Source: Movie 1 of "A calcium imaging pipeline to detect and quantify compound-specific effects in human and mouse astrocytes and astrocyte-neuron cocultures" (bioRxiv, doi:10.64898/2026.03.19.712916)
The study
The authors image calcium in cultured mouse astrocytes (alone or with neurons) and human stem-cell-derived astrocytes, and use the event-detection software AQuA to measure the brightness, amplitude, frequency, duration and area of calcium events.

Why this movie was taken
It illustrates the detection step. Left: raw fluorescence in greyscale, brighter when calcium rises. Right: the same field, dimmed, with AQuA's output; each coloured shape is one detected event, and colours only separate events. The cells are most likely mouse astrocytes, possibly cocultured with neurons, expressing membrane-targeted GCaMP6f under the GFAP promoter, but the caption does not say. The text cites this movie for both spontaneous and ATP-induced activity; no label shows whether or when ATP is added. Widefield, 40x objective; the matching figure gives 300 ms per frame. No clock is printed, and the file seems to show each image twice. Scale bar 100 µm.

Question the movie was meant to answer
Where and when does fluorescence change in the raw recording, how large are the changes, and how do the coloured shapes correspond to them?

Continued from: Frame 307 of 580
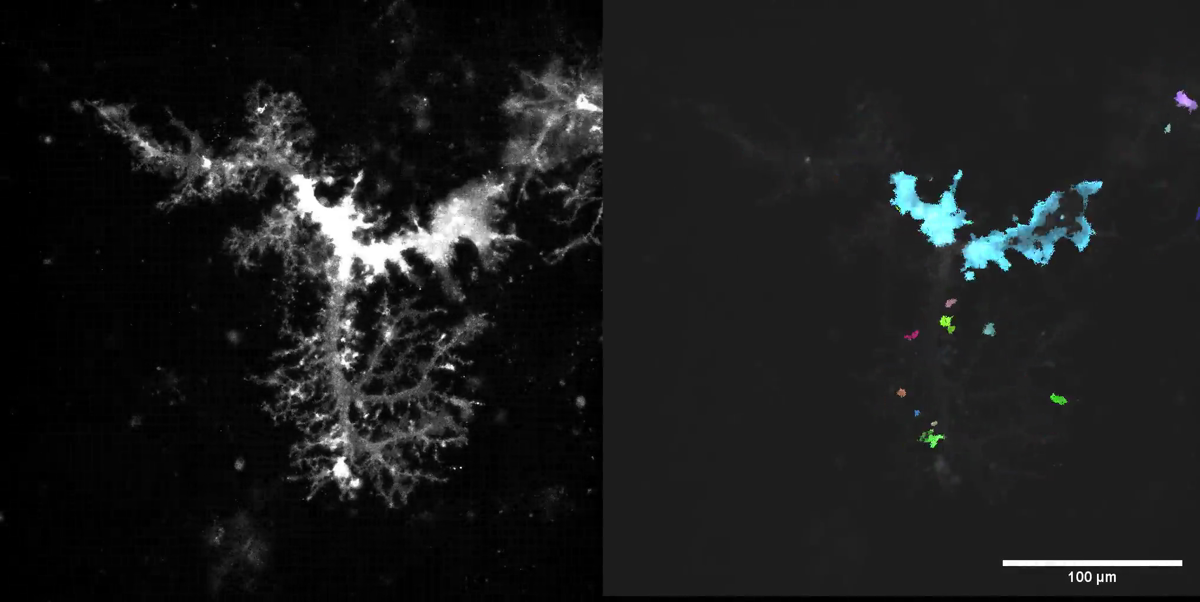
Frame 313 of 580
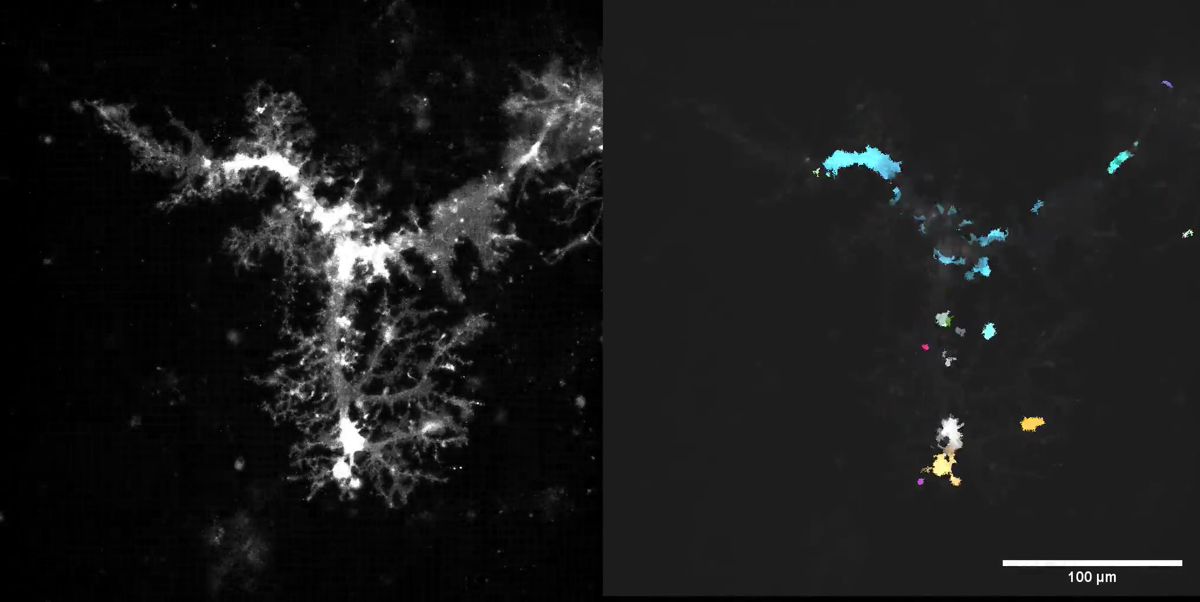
The astrocyte's two converging fronts meet at the edge of the soma core, and a wave then runs outward along the upper process as the cell recovers behind it. AQuA closes its gap by frame 308 and covers the core's upper part, at most about 40%. The upper edge then advances about 40 µm by frame 313, near 22 µm/s, but specks and a separate patch ignite ahead of it at frames 310-311 before fusing. Foci near threshold probably speed the spread, as expected of regenerative IP3-receptor release.

The junction hollows and then fragments, and the sheet loses its remaining event without being re-excited. That fits waves meeting refractory territory, so the outward front probably continues the junction's own event.

The trunk carries only small events, yet the lower hub ignites at frame 309, about 115 µm from the junction, followed by an adjoining, separately labelled event at 312. A lower side branch also fires, so these foci probably arise locally from raised IP3 rather than conduction. A thin process between the sheet and neighbouring arbor also lights up, but contact or coupling is unproven.

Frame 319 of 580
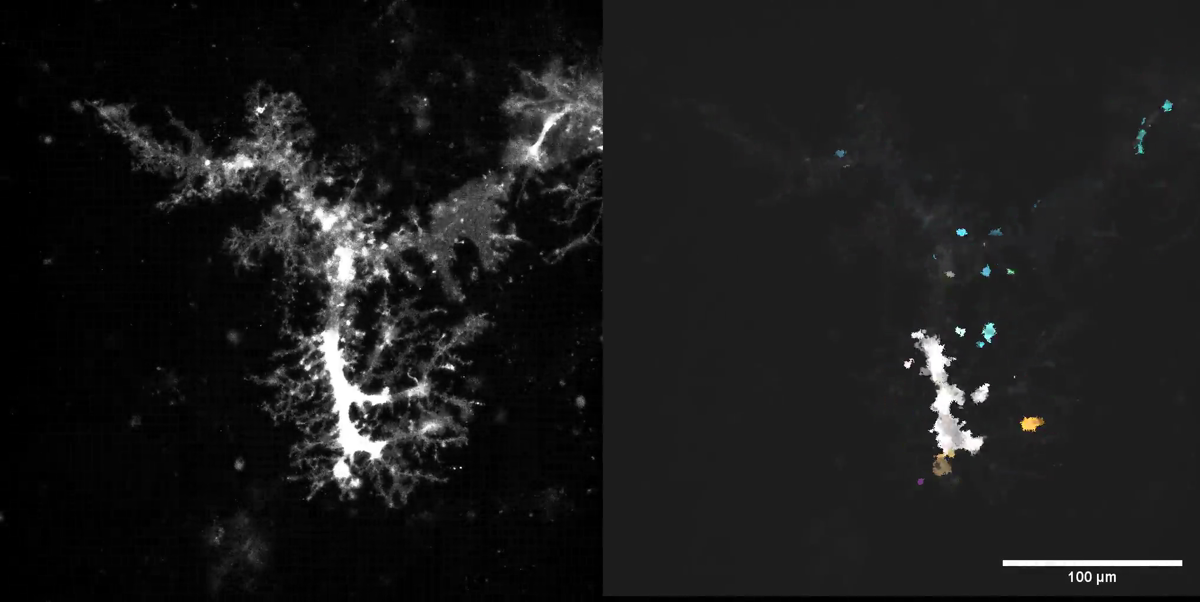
The astrocyte's lower hub launches a second inward wave up the trunk, repeating the first burst's route while the upper arbor recovers. The hub event edges only about 9 µm up the trunk by frame 317. The raw trunk then brightens ahead of it, a separate patch lights at 318, and by 319 they have fused, placing the front about 49 µm from its start. The late jump is therefore near-simultaneous recruitment, probably of IP3-primed stores, rather than one faster front. Movement from hub toward soma supports my view that the hub fired locally. A side branch also saturates, though AQuA marks only part of it.

The upper wave stalls at its outer edge and clears from its inner end outward, leaving specks by 319. The junction keeps only small events, so its bright core is again largely undetected. In the neighbouring arbor, the spot grows to about 40 µm by 317; AQuA nearly drops it at 319 while the raw trunk stays bright, so its calcium need not have fallen that abruptly.

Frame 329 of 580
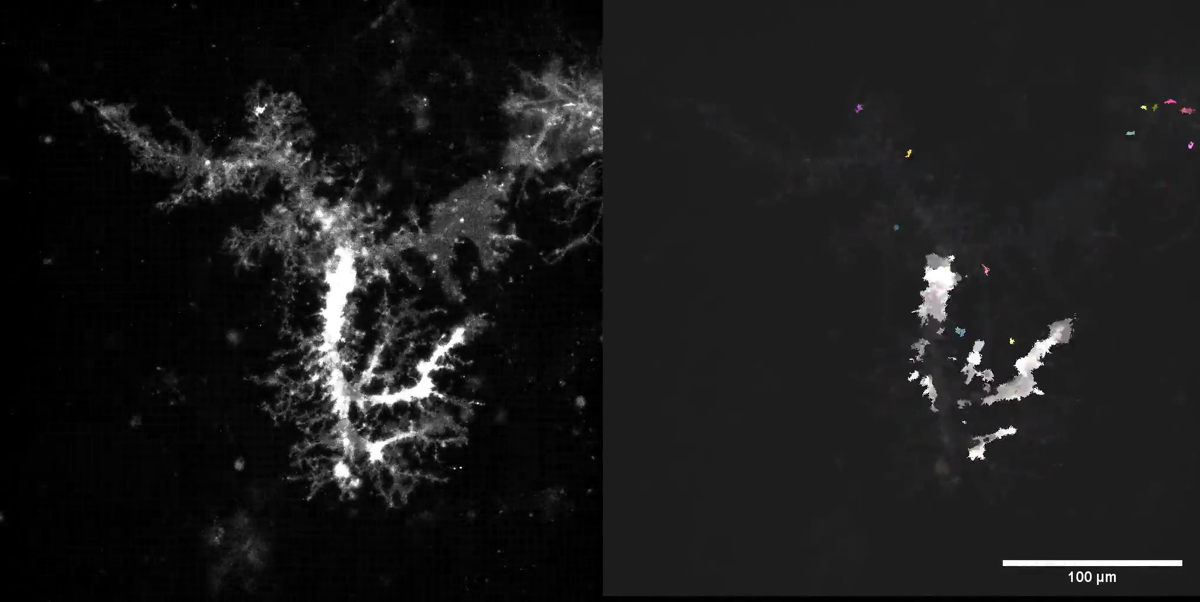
The astrocyte's lower wave splits at a branch point, with calcium moving into the probable soma and out to a side-branch tip while the shared origin recovers. The trunk front advances about 43 µm by frame 329, a steady 14 µm/s or so at 300 ms per frame. It crosses the bright soma core to its upper edge, covering about 65% of it, without the slowing seen in the first burst. The side branch is recruited abruptly by frame 321; its front then travels about 40 µm outward, near 15 µm/s. Regenerative IP3-receptor release would explain spread both ways, and refractory receptors behind probably prevent back-firing.

The hub clears first, then the branch junction from frame 326, leaving separate pieces that AQuA still displays alike, although an offshoot of the hub stays active and extends into a fine process. Raw saturation persists across part of the trunk after AQuA hollows it, again masking the decline.

The neighbouring arbor's raw trunk fades by 321-322, so AQuA dropped a transient already ending.

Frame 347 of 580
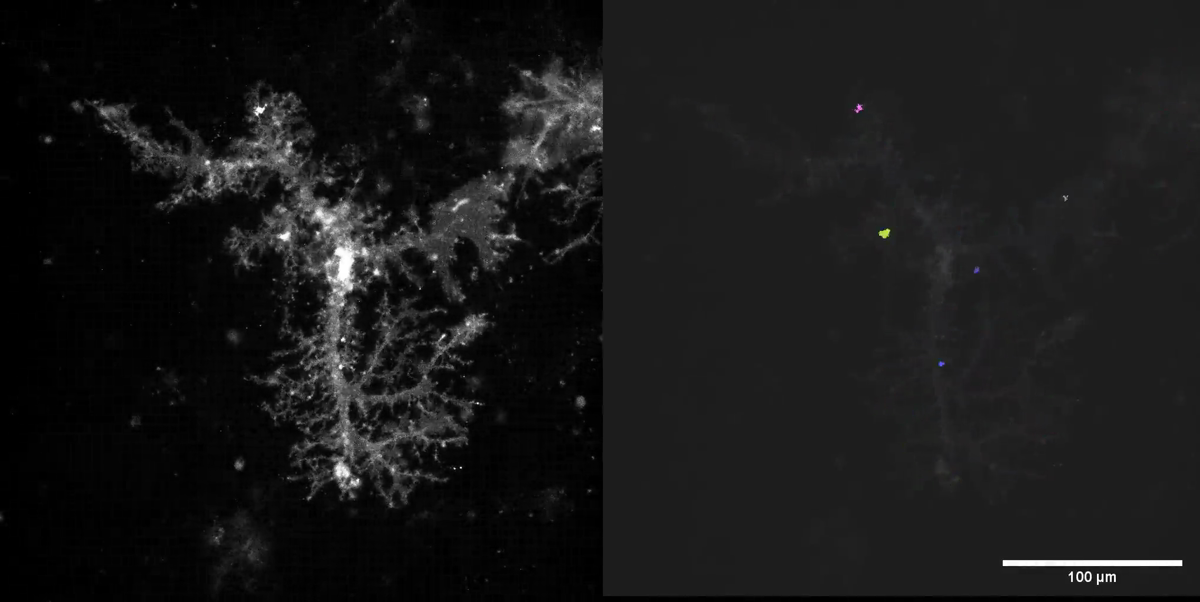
The astrocyte's second burst ends as its lower wave dies inside the probable soma and the branches recover within about 4 s, presumably as pumps clear calcium. The front makes no further advance beyond the upper edge of the soma core after frame 329. Its event hollows by 332, breaks into specks by 338 and is gone by 341. The first burst's lower wave ended at the same edge. Each time the junction just above had fired some 5-7 s beforehand and did not light again, so lingering IP3-receptor inactivation or partly depleted stores there probably stop the wave. Dilution in the wider soma is an alternative. In mouse hippocampus, too, some astrocyte events start in distal processes and fade before activating the soma (PMC11089000), but these waves get slightly further.

The side branch clears from base to tip, in the order it was recruited. Its tip holds a patch about 15 µm long until 338, and the raw signal there fades more gradually after AQuA drops it.

Local signalling resumes almost immediately: a streak about 10 µm long lights inside the dim sheet by 341, then a trunk spot and another beside the soma. AQuA reduces the streak to a speck by 347 although the raw streak remains bright. The bursts lasted about 13 and 18 s and began nearly 80 s apart, but two are too few to establish a rhythm.

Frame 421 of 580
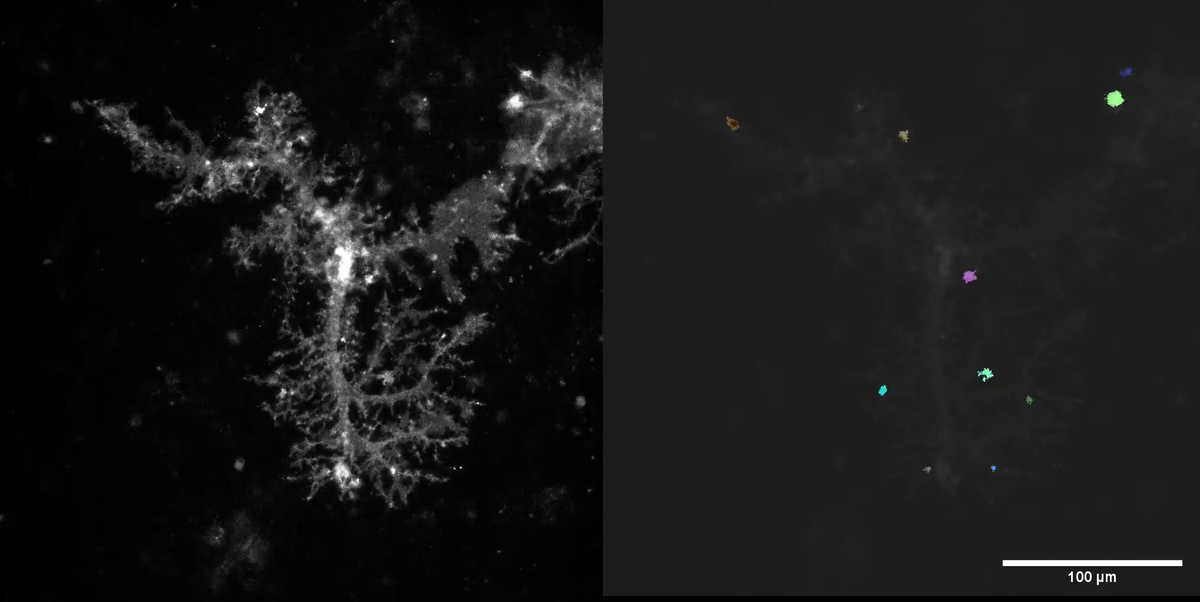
The astrocyte returns to local signalling for about 22 s, but one lower-right side branch shows a release event of intermediate size. It covers about 15 µm at frame 372; by 384 it keeps the same AQuA identity, has grown inward across a branch point to about 37 µm, and saturates the raw signal. By 396 only specks remain, with no trunk wave in the sampled frames. Neighbouring stores were probably recruited by regenerative IP3-receptor release, which then failed for want of enough IP3 or releasable calcium; the larger trunk may also dilute the signal.

Elsewhere, excitable sites appear to recur: the tuft spot active at 347 is marked again at 396, and a focus beside the probable soma, active at 347-359, is matched by another within about 5 µm at 421. Both stay confined. In the neighbouring arbor, one spot lasts at least 7 s from 396, and a second, about 10 µm across, lights nearby at 421. Activity falls to about four small events at 409, so the pattern still looks like spontaneous local firing.

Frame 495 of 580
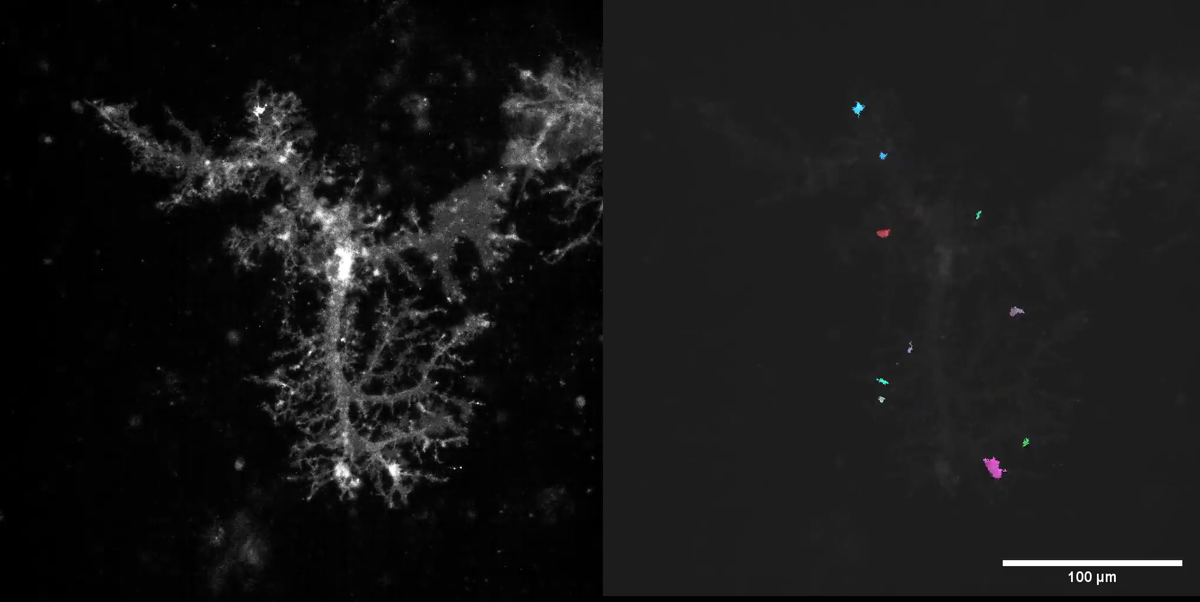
The astrocyte stays in local signalling for a further 22 s, with calcium rising at scattered sites and no arbor-wide wave. The focus beside the probable soma keeps its AQuA identity to about frame 457, roughly 12 s in all, yet stays within about 10 µm. Slow clearance or continued calcium entry could sustain it without recruiting neighbouring stores.

Near the lower hub, a site marked as a speck at 421 returns as an event about 15-20 µm across from 481 to 499. The same site held events at 173-195 and 271-284. Such reuse supports intrinsically excitable membrane-store contacts. Two tuft spots also persist from 483 to 495, while events above the soma and on the side process are briefer.

The neighbouring arbor fires across roughly 20 µm at the field edge at 458, without a matching large event in the main astrocyte. This lull, about 46 s so far, is still shorter than the previous one, so it does not test a rhythm.

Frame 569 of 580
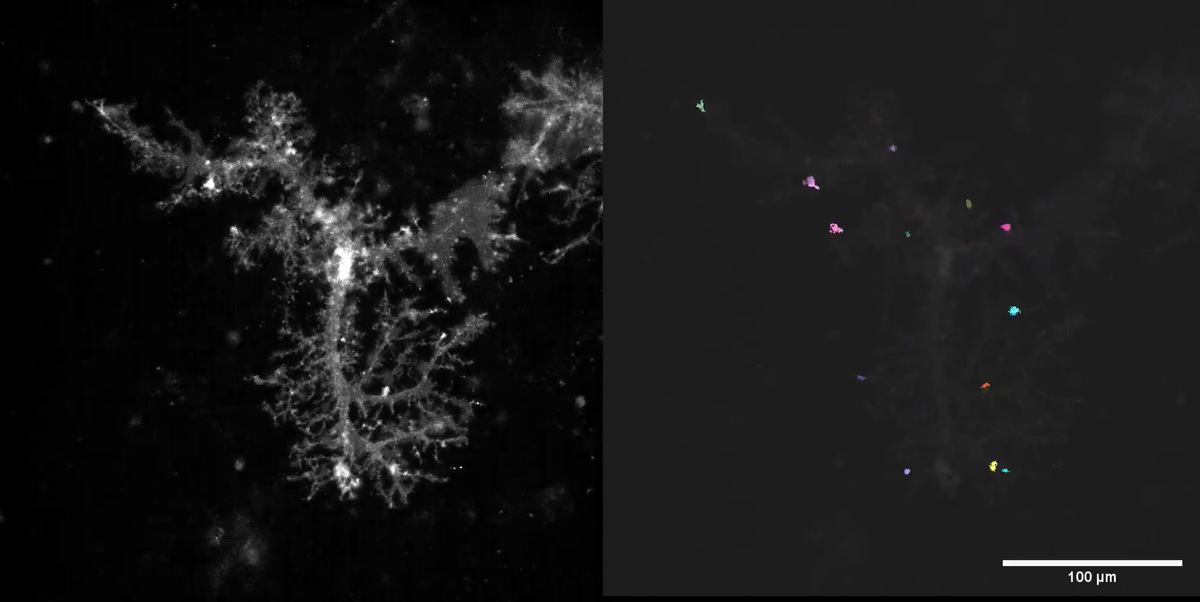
The astrocyte leaves local signalling for two larger releases in its side territory, neither becoming a cell-wide burst. A lower side-branch tip fires first, saturating across about 25 µm by frame 507. From about 505 the side process lights where it joins the dim sheet and spreads both ways: inward at about 10 µm/s, halting some 20 µm short of the soma by 513, and outward through the sheet, where only a thin rim remains by 520.

After a quiet spell the same place ignites again at 546. Calcium again travels both ways, near 10-12 µm/s, making one event about 75-80 µm long by 557. This time the inward front reaches the edge of the soma but does not enter its core. The middle hollows while both ends stay full, as two regenerative fronts leaving one origin would do.

Refiring about 12 s after the first onset means this territory's refractory period is shorter than that. By 569 only a dozen small events remain, with no trunk or upper-arbor wave; low IP3 or dilution at the soma probably halts spread. One connected event favours continuity with the sheet, though gap junctions remain possible. The second release comes roughly 80 s after the second burst began, close to the previous spacing, but is too restricted to establish a rhythm.

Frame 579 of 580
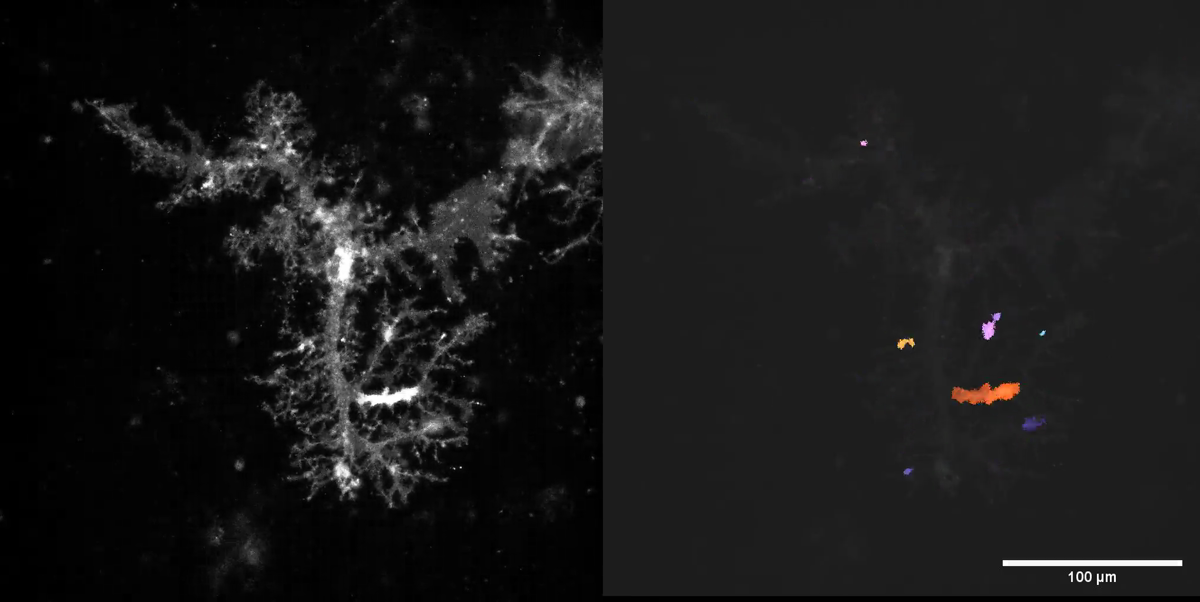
The astrocyte ends the recording in mid-event, as one focus on a lower side branch grows into a regenerative release that fills the branch but not the trunk. The focus is about 5 µm across at frame 569 and still under 10 µm at 572. Calcium then climbs inward at roughly 11 µm/s, reaching the trunk's edge by 576, and stops. The outer front then advances from 576, making the event about 38 µm long by 579 under one AQuA identity. Its inner part already dims in the overlay while the raw branch stays saturated.

The slow start suggests calcium building until neighbouring IP3 receptors crossed threshold. The larger trunk probably dilutes the signal, or its stores are less primed.

A lower-right branch lights about 13 µm by 571 without travelling and fades by 579. Two branches nearer the soma light by 577. Several foci within 3 s could begin another burst, but the movie stops too soon to tell, and nothing here shows whether ATP was added.

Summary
The astrocyte, most likely a mouse cell carrying membrane-targeted GCaMP6f, signals mainly through small calcium events in separate branches (median about 2 s), punctuated by regenerative bursts. Times assume 300 ms per frame.

In the first burst (about 7-20 s), the upper branches and the junction above the probable soma fired. Foci in the lower arbor then fused and launched a wave up the trunk that slowed from about 13 to 8 µm/s and entered the soma core, where it met a front coming inward along the side process; both died there. About a minute of local events followed.

The second burst (about 83-102 s) began in the upper process and neighbouring arbor. Fronts from the side sheet and the upper junction met beside the soma, a wave ran outward along the upper process, and the lower arbor sent another wave into the soma core. Local activity then returned, with two side-process events (from 151 and 164 s) and a side-branch release at the end (174 s).

Release through IP3 receptors probably carries the waves, and refractory stores or dilution in thicker compartments probably stop them; neither was tested.

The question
Partly. Where and when are clear: fluorescence rises in fine branches throughout, and across the soma, trunk and side sheet in bursts (frames 23-66 and 278-338). Detected events span a few micrometres to about 90 µm. How large is not answered: the raw display saturates in the larger events, and in the soma core even at rest, and there are no traces or ΔF/F values.

The shapes track most rises and moving fronts (43-62, 301-329) and mark rises in the soma core that saturation hides (55, 329). They miss or drop some bright regions: the upper process's gaps (49), the sheet's streak (347) and the neighbouring trunk (319). One displayed colour can also cover regions that ignite separately (303-307).

No label shows whether ATP was added. In the study's labelled ATP recordings, roughly 85-98% of the cell area brightens within about a second and most stays raised for several seconds; here at most about 30% is raised at once and territories fire in turn. That fits spontaneous activity better, though those cells differ in shape and display.

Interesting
The lower arbor sends waves that stop inside the soma. In both bursts a wave climbed the trunk, crossed the soma core and halted at its upper edge, where the junction above had fired 5-7 s earlier. That junction may be a refractory barrier. Sure of the route and stopping place, from two examples; unsure why it stops. Test: longer recordings, local IP3 uncaging at hub and junction at varied delays, and IP3R2 knockout.

The side process conducts both ways. In the first burst and at frames 505 and 546, calcium left a point along the process in both directions; in the second burst it ran inward from the sheet. The sheet may belong to this astrocyte or be a coupled neighbour; sure of the traffic, unsure of the anatomy. Test: single-cell dye filling and gap-junction block.

Some small sites recur or persist. One site near the hub fired at frames 173, 271, 420 and 481, and tuft and soma-side spots lasted 12-15 s, perhaps at store-membrane or mitochondrial contacts. In IP3R2-knockout mice, small sporadic astrocyte transients persist (PMC12293227), so such events need not share the bursts' source. Sure they recur, unsure why. Test: calcium-free medium, store depletion, and co-imaging of ER and mitochondria.

